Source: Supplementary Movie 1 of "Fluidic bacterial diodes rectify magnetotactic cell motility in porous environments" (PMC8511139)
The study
The authors use a uniform magnetic field to direct swimming Magnetococcus marinus (MC-1) against a controlled fluid flow in microfluidic channels, and test how flow speed and pore shape affect the cells' movement.

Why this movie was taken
It is one of three movies of the same kind of channel at different flow speeds. This one is cited for the slowest, with a maximum centerline flow of 30 µm/s; mean swimming speed is about 135 µm/s. The field is 1.75 mT. The channel is a row of wide pores joined by narrow throats (throat width 70 µm), running along the long side of the frame. The text gives a pore-to-throat width ratio of 5, though the frames look narrower, so this is unsure. Imaging is phase contrast, 10×, at 30 frames/s or more; no fluorescent label is used on the cells. Single panel, no clock. Scale bar length, playback speed and the flow and field directions on screen are not stated.

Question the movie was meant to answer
How do the cells move through the pores and throats at this flow speed?

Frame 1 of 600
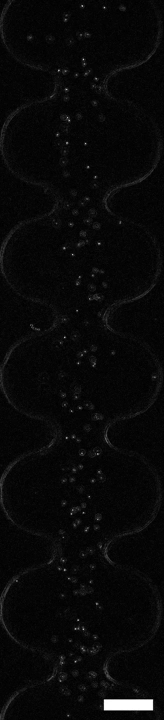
Each bright dot is probably one *Magnetococcus marinus* MC-1 cell, a roughly spherical bacterium one to two micrometres across. Other work shows that it carries a chain of magnetite magnetosomes and swims with two flagellar bundles. The field only turns the magnetosome chain, and the cell with it, like a compass needle; the flagella supply the thrust. In sediments, this alignment is thought to reduce the search for low oxygen largely to one line.

Here the field points cells upstream through pores and throats. Flow carries each cell back, while shear exerts a viscous torque that competes with the magnetic one, most strongly near throat walls. With swimming near 135 µm/s against at most 30 µm/s of flow, a well-aligned cell should advance through every throat. The experiment tests whether it does.

Cells already occupy all the pores, forming a loose column about as wide as the throats and leaving the lateral pockets almost empty. That suits cells held parallel to the channel axis, which would keep the lateral position at which they left a throat, but streamlines focused through the throats could also contribute. Sharp dots beside ringed, defocused ones place cells at several depths. No dense pile-up blocks a throat. One frame cannot reveal swimming direction.

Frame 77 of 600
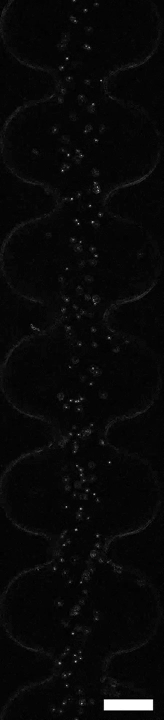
The cells are probably travelling through successive pores as a steady stream, driven by flagellar thrust along the field line. Several small groups keep their spacing while shifting in the same direction along the channel axis, and some lone cells in the lateral pockets go the same way, a few of them clearly faster than the stream. Pockets should hold the slowest opposing flow, so sustained and even quicker motion there favours swimming over passive drift. Taking that direction as upstream fits, since swimming should outpace even the centerline flow here.

The column stays about as wide as a throat while its members change place, as expected if magnetic torque holds headings near the axis despite shear. The streamlines widen into each pore, yet few cells spread with them, which weakens flow focusing as the main explanation. Alignment is not perfect: near the shoulders beside the throats, a few strays run nearly across the axis or slip back before advancing again, probably turned by the wall or briefly misaligned. Small bunches beside throat walls may be chance encounters; the throats stay open, with no lasting accumulation.

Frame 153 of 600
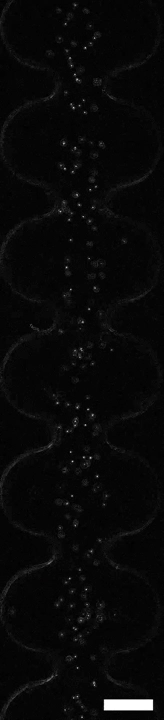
The stream keeps renewing itself: cells still pass through the throats, and slow flow probably deflects them little. Loose groups appear to move along the axis in one direction, as before, though similar neighbours make individual matches tentative. Diverging flow in a pore can push a swimmer sideways, and converging flow can push it back. With flow at most about a quarter of swimming speed, those displacements should be small, in keeping with a column that stays throat-wide.

At one throat, bunches form and give way to differently arranged groups, while cells touching the wall do not build up there. That weakens the earlier suggestion of wall slowing as a lasting cause of bunching; chance spacing looks likelier, although brief contacts remain possible.

A few cells still occupy the lateral pockets. One appears to travel nearly parallel to the axis toward a narrowing wall, where continued magnetic alignment could press it against the curve, but its fate is unclear.

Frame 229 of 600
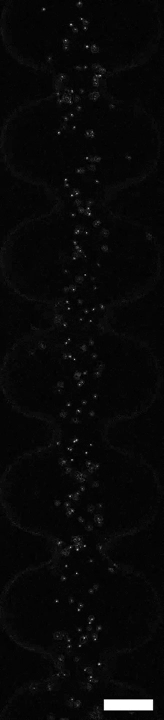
The cells keep streaming from pore to pore without losing their narrow column, so magnetic alignment probably still dominates over turning by shear. Where one pore narrows, two well-separated cells seem to approach the throat together, each keeping nearly the same lateral position and spacing. That is what near-parallel headings would produce, though look-alike neighbours keep the match tentative.

A loose bunch inside that throat seems to advance less than those two cells over the last part of the interval, and at another throat several cells now lie close to both walls. Brief slowing by wall contact or crowding therefore remains possible, but changing membership would look similar. Neither bunch blocks the passage.

The lateral pockets hold only a few scattered cells, including one near an outer wall, and the curved walls gather no visible layer. Trapping there, if it happens, must be rare or short-lived at this flow.

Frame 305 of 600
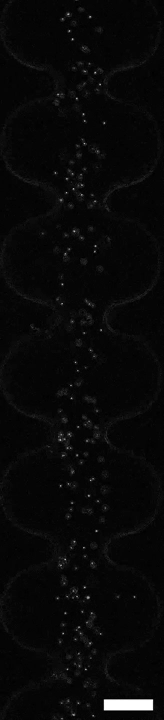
The cells advance in formation through the wide pore toward its next throat. A loose, uneven row spanning much of the stream roughly keeps its left-to-right order as it crosses the pore, and a small group from it has probably reached the throat entrance by now. Independent random walkers would scramble such an order, so the cells must share nearly the same heading, consistent with magnetic alignment dominating shear. They do not share one speed: the quicker tenth of the stream advances at least twice as fast as the slowest tenth, so rows fray lengthwise while lateral order lasts. The typical cell also advances somewhat more slowly inside the throats than in mid-pore, as stronger opposing flow in the constrictions would predict.

Outside the stream, strays that reach the shoulders beside a throat are deflected either way. One slides along the slope toward the opening, as thrust pressing it against the wall would do, while another slides outward, nearly across the common heading. Neither stays put. A small fixed signal beside one throat sits on the solid side of the wall and was already there at the start, so it is attached material and not trapped cells.

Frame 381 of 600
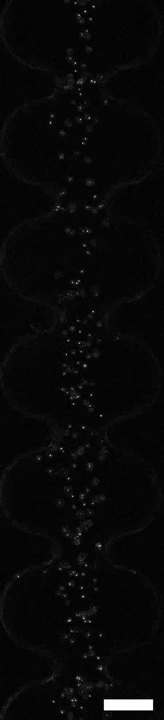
The cells still swim through successive pores with little spread in heading, although their speeds differ about twofold. A thinly populated stretch of the stream seems to cross one pore and reach its next throat with a small group close behind, and the gap closes only partly. Most cells swim near the middle of the speed range, so a gap survives the crossing even as the fastest cells run ahead into it; wandering headings would have filled it sooner. Look-alike neighbours keep this match tentative. Uneven spacing probably reflects how the cells arrived rather than queuing, since no throat holds a lasting crowd.

A few cells that stray into the pockets appear on the shoulders leading into the next throat. One moves along the wall toward the opening, as expected if thrust presses it against a slope that guides it back. Others near the shoulders drift outward instead, as flow diverging from the throat would push them, so the slope does not return every stray.

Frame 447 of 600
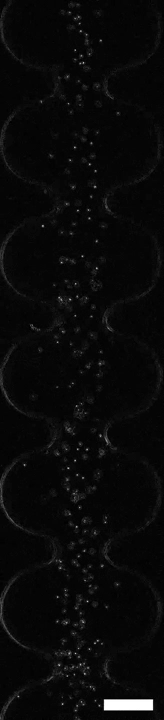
The cells are now arriving in a denser batch, and one pore fills as they swim out of the throat that feeds it. That stretch of the stream was thin at first, but by the end cells populate it from the throat outward, still in a column about as wide as the throat. This throat stays crowded for much of the interval, which tempers the earlier statement that no throat holds a lasting crowd. Its groups keep rearranging and the pore beyond keeps filling, so a richer supply looks likelier than a blockage, although slight slowing cannot be excluded.

Two strays in lateral pockets appear to travel the same way as the stream toward narrowing shoulders, and one seems to slow as it nears the wall. Thrust along the field would carry them there, whereas flow is expected to oppose it. These matches are tentative. The shoulders gather no visible layer, so most strays probably slide on or leave.

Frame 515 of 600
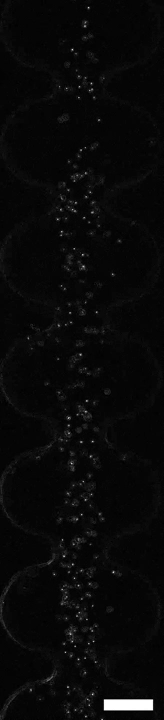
The cells carry a natural gap through one throat and into the next pore, showing how closely they share a swimming direction. A thinly populated stretch stays recognisable as the group behind it crosses the throat, and this group's front advances steadily. The front was nearly level in the throat and now tapers, with a few central cells leading. Since opposing flow should be fastest along the centreline, flow alone should not give these cells the lead; faster individual swimmers look likelier.

The pore that filled earlier stays full, with about fifty cells counted in it, while numbers rise in pores further along. Typical speed does not fall, so the denser stretch is a sustained richer supply spreading along the channel, not a blockage.

One slow cell in that full pore stops advancing in mid-stream near frame 488 and then drifts straight back at a small fraction of its neighbours' speed. It has probably stopped swimming and become a passive marker of the flow, which directly supports the view that the others swim upstream by their own thrust.

In the lateral pockets, strays near the shoulders slide outward more often than toward the throat. Most cells still keep to a throat-wide column, as magnetic alignment predicts.

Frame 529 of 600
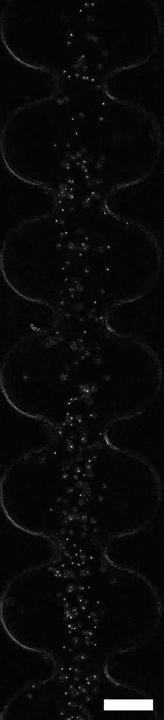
The cells keep swimming up the axis, but a stray at one shoulder shows that contact with a slope does not always guide them back to the throat. This cell, traceable because few others are near, slips along the wall away from the opening, nearly across the common heading. Upstream thrust alone should slide it toward the throat, so diverging flow or local reorientation at the wall is probably pushing it outward. This qualifies my earlier suggestion that the slope returns strays.

A second stray, in open fluid beside the dense stream, advances nearly straight and faster than a clump at the stream's edge. Slower opposing flow there could help, as could a faster swimmer or less crowding.

In another throat, several cells draw into a level row that creeps forward while leaders in the next pore following behind move faster. Stronger opposing flow in the constriction probably contributes, though individual swimming speeds may differ. The throat stays open.

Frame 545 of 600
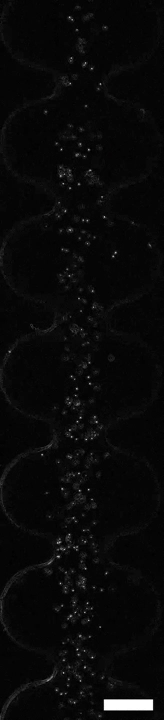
The cells evidently differ in swimming speed even when they share a heading. In one lateral pocket, a stray climbs steadily behind a slower one on almost the same line until the two lie side by side, covering roughly twice the distance. Both are well away from walls and other cells and should meet similar flow at that lateral position, so differences in flagellar thrust are a likely cause, although different depths could also expose them to different flow. Such differences would slowly stretch a group lengthwise without widening the column.

In the main stream, the level row seen in the throat has moved out into the next pore and become ragged, as unequal speeds would predict. The group behind it also advances, followed by two loose clumps leaving their own throat. At another throat, several cells appear to skirt the wall and keep pace with neighbours in the stream. This weakens the case for wall slowing, though replacement by look-alike cells is possible.

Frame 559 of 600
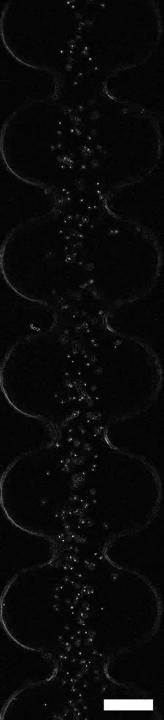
The cells again differ in speed while sharing a heading, by more than this flow can easily explain. Below one throat, the outermost cell of a small row starts slightly behind, passes its neighbour and enters the throat near the wall, covering about twice the distance of the clump beside it. Opposing flow of at most 30 µm/s should give swimmers of typical speed less than a third of difference, so propulsion, clumping or drag from nearby surfaces probably contributes.

At the opposite side of the stream, a cell veers outward to the shoulder while still advancing. That drift is too steep for weak diverging flow alone, so a misaligned or curving swim is likelier. Another stray beside the opposite shoulder slows almost to a halt.

In the lateral pocket, the two strays that had drawn level now appear to advance side by side at similar speeds. This weakens my earlier inference of a fixed speed difference between them; one may have changed speed, or the pair may interact hydrodynamically.

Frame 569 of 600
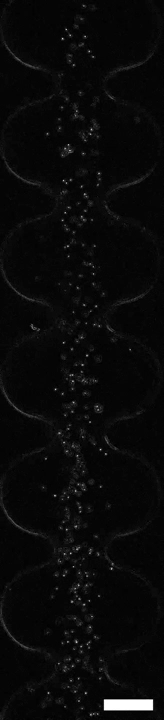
The cells' sideways drift depends on where they are relative to the throat. Approaching one throat, three cells start nearly in file along the axis, then fan out: the leader goes almost straight, while the two behind drift outward toward the shoulder, the last one most. Another cell, just leaving the same throat near that side, moves inward instead. Opposing flow would spread cells on the approach and gather them on exit, but flow this weak probably cannot explain the steepest drift, so imperfect alignment or curving swimming likely adds to it.

At the throat's opposite wall, a cell advances about as far as the one leaving it, further evidence against general wall slowing. A pair beyond the throat covers more ground, and its trailing cell closes in until the two nearly overlap, though they may lie at different depths.

At another shoulder, a stray slips outward and slightly back, away from the opening, again showing that slopes need not return strays.

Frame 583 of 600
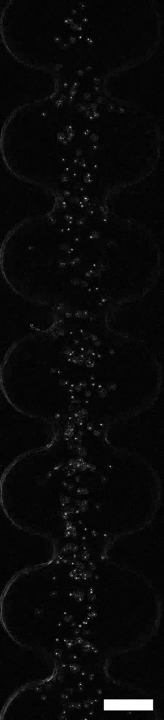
The cells show position-dependent sideways drift again, now on both flanks of the stream. As one group swims from a throat toward the middle of the next pore, two traceable cells on opposite sides move inward while covering similar distances along the axis. Two strays at the stream's edge also ease inward. In a different pore, a stray approaching the next throat edges slightly outward instead. That pattern is expected if opposing flow converges behind swimmers leaving a throat and diverges ahead of those approaching one.

The steepest inward path still seems too oblique for this weak flow alone, so imperfect alignment probably adds to it. A cell leaving close to the throat wall goes nearly straight, even slightly outward, yet advances about as far as a clump nearer the axis. This again argues against lasting wall slowing and shows that flow does not dictate every path. The two edge strays advance unequally, the leader pulling ahead, so swimming speeds probably differ. The column remains throat-wide.

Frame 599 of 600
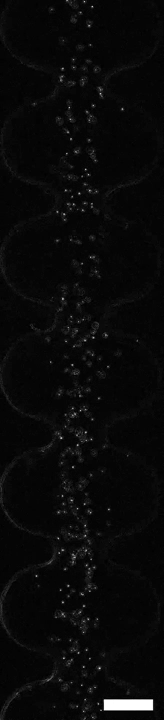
The cells still swim upstream in a throat-wide column, but one stray briefly goes against the common direction. It first slides along a pocket's sloping wall toward the throat, touches the slope, then leaves it over the last few frames, moving back and toward the axis nearly as fast as its neighbours advance. Flow cannot carry it so fast: a cell that apparently stopped swimming earlier still drifts back in mid-stream several times more slowly. The stray has therefore probably turned or swum backward. In another magnetotactic bacterium, wall and magnetic torques together turn cells off walls in U-turns, while abrupt reversals are no commoner at walls [PMC9365388]. Active turning thus joins diverging flow as a possible reason strays slip back.

In the same pocket, a defocused cell advances straight along the axis, as magnetic alignment predicts. A stray nearer the stream first climbs straight, then veers inward toward the throat, opposite to the expected pull of diverging flow, so individual steering matters too. Another cell covers only about a third of its neighbours' distance, again suggesting unequal propulsion. Over the movie, no throat shows lasting blockage.

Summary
*Magnetococcus marinus* cells swim upstream through successive pores, propelled by flagella while the field turns their magnetosome chains toward the channel axis. Two observations support the direction: one cell that stops advancing near frame 488 then drifts steadily the other way until the end, and in companion movies of the same channel, cited for other flow speeds, many cells are held near the throats or carried back along the centreline. From frame 1 to 599 the cells keep to a roughly throat-wide column and leave the lateral pockets nearly empty, as expected if magnetic torque outweighs turning by shear. Groups and gaps cross pores with lateral order largely kept (frames 77–381, 515), although speeds differ at least twofold. Cells typically advance about a tenth more slowly in throats than in mid-pore, as stronger opposing flow there predicts. Supply rises through the movie by more than half, most visibly as one pore fills by frame 447 and stays full, with no fall in speed. Flow-like sideways drift is small: outward approaching a throat, inward leaving it. Strays at sloping walls slide either way, more often outward, and some slip back (569, 599). A fixed signal beside one throat is attached material outside the fluid, present from frame 1.

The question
At this slow flow, most cells advance steadily along the axis, pass the throats without lasting blockage and spread little into the pores. Frames 1, 229, 515 and 599 show the persistent column; the intervals ending at 305, 447 and 515 show groups advancing; those ending at 529–599 show individual paths. Throat edges are no slower than the throat centre, so walls do not hold the stream back. Some strays in the pockets slow or slip back at sloping walls, but no visible layer builds up. The movie answers the question well for collective passage; look-alike cells limit single-cell tracking, and absolute speeds cannot be given without frame timing. In the companion movies, cells instead gather in the corners just downstream of each throat, and in one the centreline carries them back. Steady passage is therefore not general, and the stated study design points to flow speed as the cause.

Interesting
First, the cells leave most of each pocket unvisited. Strong alignment may speed passage but restrict searching of side spaces in sediment. The distribution is clear; its cause is less certain, since upstream swimming through earlier throats may already have filtered the cells. Weaken or rotate the field, introduce cells across a pore's full width, and measure pocket visits.

Second, strays at sloping walls often leave outward, and a few go backward (529, 569, 599). Wall torque, diverging flow or active reversal could act. In another magnetotactic species, wall and magnetic torques combine to turn cells off walls, without extra reversals there [PMC9365388]; MC-1 can reorient within about 5 milliseconds [PMC7010408]. Confidence is good for the slips, and moderate for active turning in the last one, which is far faster than the passive drifter. Fast three-dimensional tracking, with and without flow and with non-motile cells, would separate these causes.

Third, cells sharing a heading advance unequally (545, 559, 599), and a cell that is fast in the first half of a long track is usually fast in the second. Differences in propulsion, depth or crowding could contribute, but flow of at most 30 µm/s is too weak to explain a twofold range. One unequal pair later moved at similar speeds (559), so speeds are persistent but perhaps not fixed. Track single cells repeatedly in a straight, flow-free channel with fluorescently labelled flagella.

